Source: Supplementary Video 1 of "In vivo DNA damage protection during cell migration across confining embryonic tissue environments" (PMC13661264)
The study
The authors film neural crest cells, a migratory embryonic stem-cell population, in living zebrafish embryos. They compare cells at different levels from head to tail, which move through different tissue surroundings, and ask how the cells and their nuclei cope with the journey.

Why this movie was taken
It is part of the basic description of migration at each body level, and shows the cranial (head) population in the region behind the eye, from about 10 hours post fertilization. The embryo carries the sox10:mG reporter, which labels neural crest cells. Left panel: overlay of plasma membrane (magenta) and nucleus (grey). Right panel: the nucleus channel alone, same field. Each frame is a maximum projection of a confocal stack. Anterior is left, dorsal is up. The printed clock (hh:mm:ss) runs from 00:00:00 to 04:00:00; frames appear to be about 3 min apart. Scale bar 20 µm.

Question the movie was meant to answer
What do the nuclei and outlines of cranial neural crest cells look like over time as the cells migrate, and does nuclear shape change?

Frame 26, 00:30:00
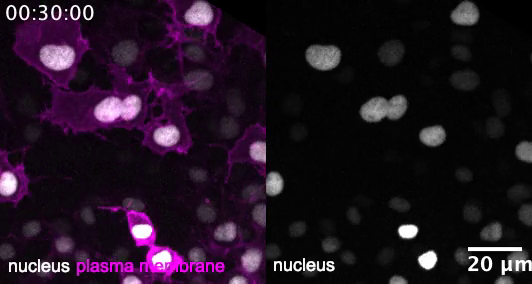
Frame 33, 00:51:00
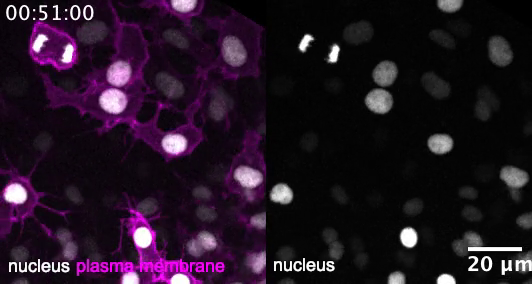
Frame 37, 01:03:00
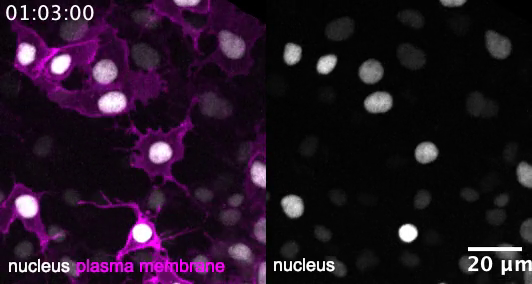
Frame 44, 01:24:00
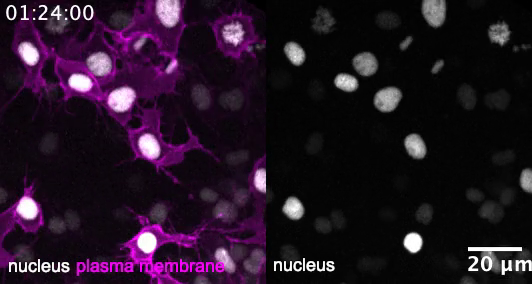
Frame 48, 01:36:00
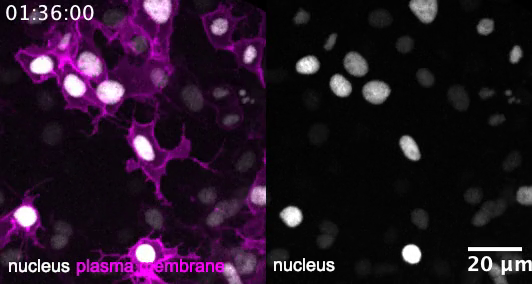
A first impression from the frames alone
Nuclei dent, bend or cleave in the roughly 10-25 minutes before chromosomes condense. Frames show that most of the bright cells that divide in view first change from a smooth oval to a dented, bean- or heart-shaped nucleus and then condense. The dorsal-posterior cell is the clearest: shallow dent at 63 min, bean at 66-69, deep cleft by 81, jagged chromosomes at 84. The star-shaped cell repeats it (side notch 207, heart shape 210, mottled 213-216, jagged 219). In other cell types, centrosomes and microtubules can invaginate the envelope before breakdown (established). Inference: part of the 'nuclear deformation' in migrating crest may be a cell-cycle state rather than a response to confinement, which would bias shape comparisons between body levels unless late-G2/prophase cells are removed. Counter-evidence: the brightest cell stays smooth until about 12-18 min, and some notched nuclei never divide in view.

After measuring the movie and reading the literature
Nuclei often dent shortly before crest cells divide
In one living zebrafish head, 6 of 9 neural crest nuclei followed into division became clearly dented or cleft in roughly the last 20 minutes before their chromosomes condensed; what makes the dent was not tested.

Not tested: no cell-cycle, envelope or centrosome label, no 3D data, no inhibitor, and one cranial embryo. The strictest control also weakened the result: only three control tracks have nuclei as large as those about to divide, all three dent at some time, and 6 of 9 then gives p=0.019 at 0.8 micron.

Nuclei of migrating crest are watched here for signs of squeezing. The first reader noticed that nuclei dent before dividing. I aligned nine dividing nuclei to the first frame of jagged chromosomes and measured the deepest inward dent. Six of nine formed a dent of at least 1 micron in the last 21 minutes; three did not. In the same cells 21 of 62 frames in that period reached 0.8 micron, against none of 100 in the preceding 42 minutes. None of the six had an equally deep earlier window once overlapping-pair frames were set aside. Across eight cells with enough history, seven were deeper in the last window than in the one before (p=0.016). Five of the six held at every outline threshold; the second dorsal cell did not, though its cleft is plain by eye.

The dent begins about 6-21 minutes before condensation, and in four of the six it is shallower again in the last frame. It is not exclusive to division: two nuclei dented without dividing in view.

The best explanation is a late-G2/prophase shape change. It occurs in a space the authors measured as wide, and two premigratory mid-trunk cells repeat it by eye. Other movies add little: one anterior-trunk nucleus touches a neighbour, one nucleus in a spt mutant is notched shortly before apparent condensation but also much earlier, and one confined trunk nucleus becomes more compact before division. Contact with unlabelled cells remains possible. In two of the six a labelled nucleus lies within about 5 microns; in the others it is 7.6-24 microns away.

HeLa nuclei are known to do this, first through chromatin-linked fluctuations and later centrosome pressure. Which force acts here is unknown. What is left as new is the in vivo crest case and its partial recovery.

The source text does not describe it; tracking runs until division with all timepoints included. The two supplementary figures concern other measurements; main and Extended Data images were unavailable. The effect on mean circularity is small (0.936 to 0.906) and, in unconfined cells, would work against the reported head-to-tail trend (inference). The confinement conclusion is not threatened; only event counts in non-confined cells might be touched.

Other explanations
1) Contact with neighbours or rotation in 3D (about 15%). At the deepest dent the nearest labelled nucleus is 14.9 um (dorsal-posterior), 24.4 (anterior-ventral), 8.8 (mid-dorsal), 7.6 (star), but only 5.0 (large dorsal) and 4.9 (second dorsal). Light in the notch is above the surrounding ring in every cell (e.g. 24 versus 6 in the star cell), as blur from the nucleus itself would give, so this does not decide. A dim nucleus lies by the large dorsal dent at frames 73-75. Unlabelled cells cannot be excluded.
2) Large, flat nuclei fold more, whatever the cycle stage (about 10%): not excluded by controls across cells (3 size-matched tracks, all ever dented); the within-cell timing argues against it.
3) Two nuclei overlapping: explains early lobed readings about 150 min before division (overlapping pair, frames 20-28 of the supplied strip), not the dents, after which one plate forms.
4) Squeezing during migration: fits some non-dividing dents. One anterior dorsal nucleus is bean-shaped on and off over frames 74-96 and one heart-shaped at 80-82; the third control hit is an overlap.
5) Chance: p 0.019 in the strictest control set, much lower in the others; post hoc, one embryo.

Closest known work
Nearest opened: PMC10338514. HeLa nuclei show increasing inward fluctuations in late G2 and early prophase, becoming deep, irreversible invaginations near envelope breakdown, partly from centrosome pressure. Same: inward dents before condensation. Left as new: the same kind of event in embryonic crest in vivo (6/9 cells, one embryo), 1-2 um deep over minutes, with partial recovery before condensation in 4 of those 6, where the HeLa account stresses growing instability.
Not opened (abstracts): PMC10791920 and PMC7262599, centrosome positioning and the prophase nucleus.
Source PMC13661264 (opened): not reported in the text read.

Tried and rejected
Went against the reading: 3/9 cells below 0.8 um; dim dorsal-right cell no different from its past (33 of 39 earlier windows as deep) and second dorsal cell not robust to re-outlining; all 3 size-matched control tracks dent at some time, p=0.019; two non-dividing bright nuclei dent; MOESM6 confined nucleus does the opposite; spt nucleus also notched much earlier. First segmentation used solidity, was insensitive and lost the second dorsal track, so it was replaced.
Bias claim: small. My circularity (not ImageJ's) is 0.906 in the last 21 min, 0.936 earlier in the same cells, 0.943 in other bright nuclei; frames below 0.81 are 11.3%, 2.0%, 2.5%; adding the last 21 min changes a 63-min track mean by at most about 0.04, and in two cells does not lower it. A strong bias between body levels is rejected for this movie; trunk levels were not measured.

